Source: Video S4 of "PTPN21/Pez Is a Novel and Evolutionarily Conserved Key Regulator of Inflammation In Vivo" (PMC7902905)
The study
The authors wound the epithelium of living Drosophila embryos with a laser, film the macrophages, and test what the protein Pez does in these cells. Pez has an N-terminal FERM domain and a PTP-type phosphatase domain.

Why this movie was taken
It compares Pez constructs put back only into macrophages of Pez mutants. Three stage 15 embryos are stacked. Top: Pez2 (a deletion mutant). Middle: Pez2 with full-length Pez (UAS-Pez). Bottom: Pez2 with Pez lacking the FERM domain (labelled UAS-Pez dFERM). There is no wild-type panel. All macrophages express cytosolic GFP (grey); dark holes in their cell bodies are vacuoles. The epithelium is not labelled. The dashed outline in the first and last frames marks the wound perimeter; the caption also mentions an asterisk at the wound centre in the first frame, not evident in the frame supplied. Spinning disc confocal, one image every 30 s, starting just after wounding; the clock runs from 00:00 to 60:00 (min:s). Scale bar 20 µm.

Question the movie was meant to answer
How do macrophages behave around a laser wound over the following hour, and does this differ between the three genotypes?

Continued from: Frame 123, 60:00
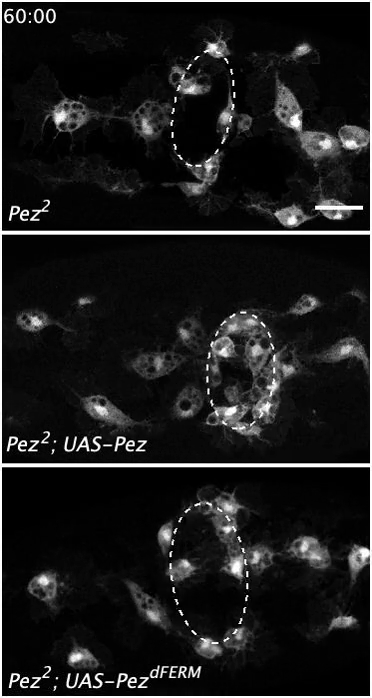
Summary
Embryonic macrophages sense damage signals from the wounded epithelium, polarise, crawl in and gather at the edge. In each embryo, about eight or nine cells were visible at 00:00, two or three of them near the wound.

Between 03:30 and 12:00, cells of all three genotypes extended lamellae toward the wound and anchored at its margin. By 15:00 the full-length embryo had the fullest ring. It packed into a collar by 35:00 and held it to 60:00, the macrophage-covered area in and around the wound staying near 1,000 µm² from about 20:00 on. dFERM cells formed a thinner ring, nearly closed at 24:30 and 31:00, that repeatedly opened and re-linked, peaking near 780 µm² and ending near 620. Pez2 cells formed a sparse network with slender bridges. It reached about 600–630 µm² between 21:30 and 31:00, then declined to about 350 as one margin cell shrank from view and another ended outside the perimeter. Its outer cells moved in at 24:30, then stalled until a late, partial advance at 57:00. Outside the rings, touching cells often separated, probably by contact repulsion competing with attraction.

The outlines shift by about 11 (dFERM), 14 (Pez2) and 23 µm (full-length) over the hour, so tissue drift contributed to some of the small "inward" and "outward" movements I reported.

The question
The movie answers partly. Macrophages approach within minutes and spread along the margin, with slower recruitment afterwards. All three genotypes can polarise, move and line the edge, so neither Pez nor its FERM domain is essential for these abilities.

Accumulation differs: by 60:00, roughly eight to ten cells occupy the wound or its edge with full-length Pez, about six with dFERM and four or five in Pez2. The difference is already apparent at 15:00 (about 930, 640 and 430 µm² covered) and clear at 45:00 (about 1,050, 740 and 490). Late loss from the margin may add to poorer recruitment in Pez2, though shrinking cell outlines and focus could contribute. This supports Pez acting within macrophages, with FERM needed for full rescue; dFERM looks intermediate. In the same study's companion movie a control embryo also builds a dense ring by 60:00 and a second mutant, PezCB, a sparser one, so the full-length panel resembles control. In the mammalian relative PTPN21, FERM also restrains the phosphatase domain (PMC10901363), so deleting it may alter enzyme activity as well as docking. One embryo each, no wild type here and unknown construct levels prevent a firm conclusion.

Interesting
1. Wound closure does not follow macrophage number. Between 00:00 and 60:00 the outlined area falls by almost half in Pez2 and full-length, but only about a tenth with dFERM; in the companion movie it falls by about a quarter in the control and an eighth in PezCB. Closure may be mainly epithelial, or initial injury may differ. Low confidence, because the epithelium is unlabelled; label its junctions and measure closure across many embryos, including embryos lacking macrophages.

2. Pez2 cells spread a wound-facing sheet at 53:00 before advancing at 57:00, having stalled while bunched with neighbours for many minutes. In other work, colliding embryonic macrophages separate within about four minutes of lamellar contact (PMC4398973), so these cells may be failing to part rather than being repelled too strongly. Alternatively, Pez might couple protrusion to traction: the PTPN21 FERM domain activates a kinesin that delivers integrins to adhesions (PMC6584639). Protrusion without advance is well seen; the mechanism is speculative. Track actin, microtubules and adhesions, comparing isolated with touching cells.

3. Macrophages mostly ring a dark centre rather than filling it, even when crowded, and the companion control does the same, so this is not an oddity of the rescue. The edge may supply adhesion or signal, or central cells may lie out of focus. Moderate confidence in the pattern; test with deeper stacks plus labelled debris, matrix and epithelium.

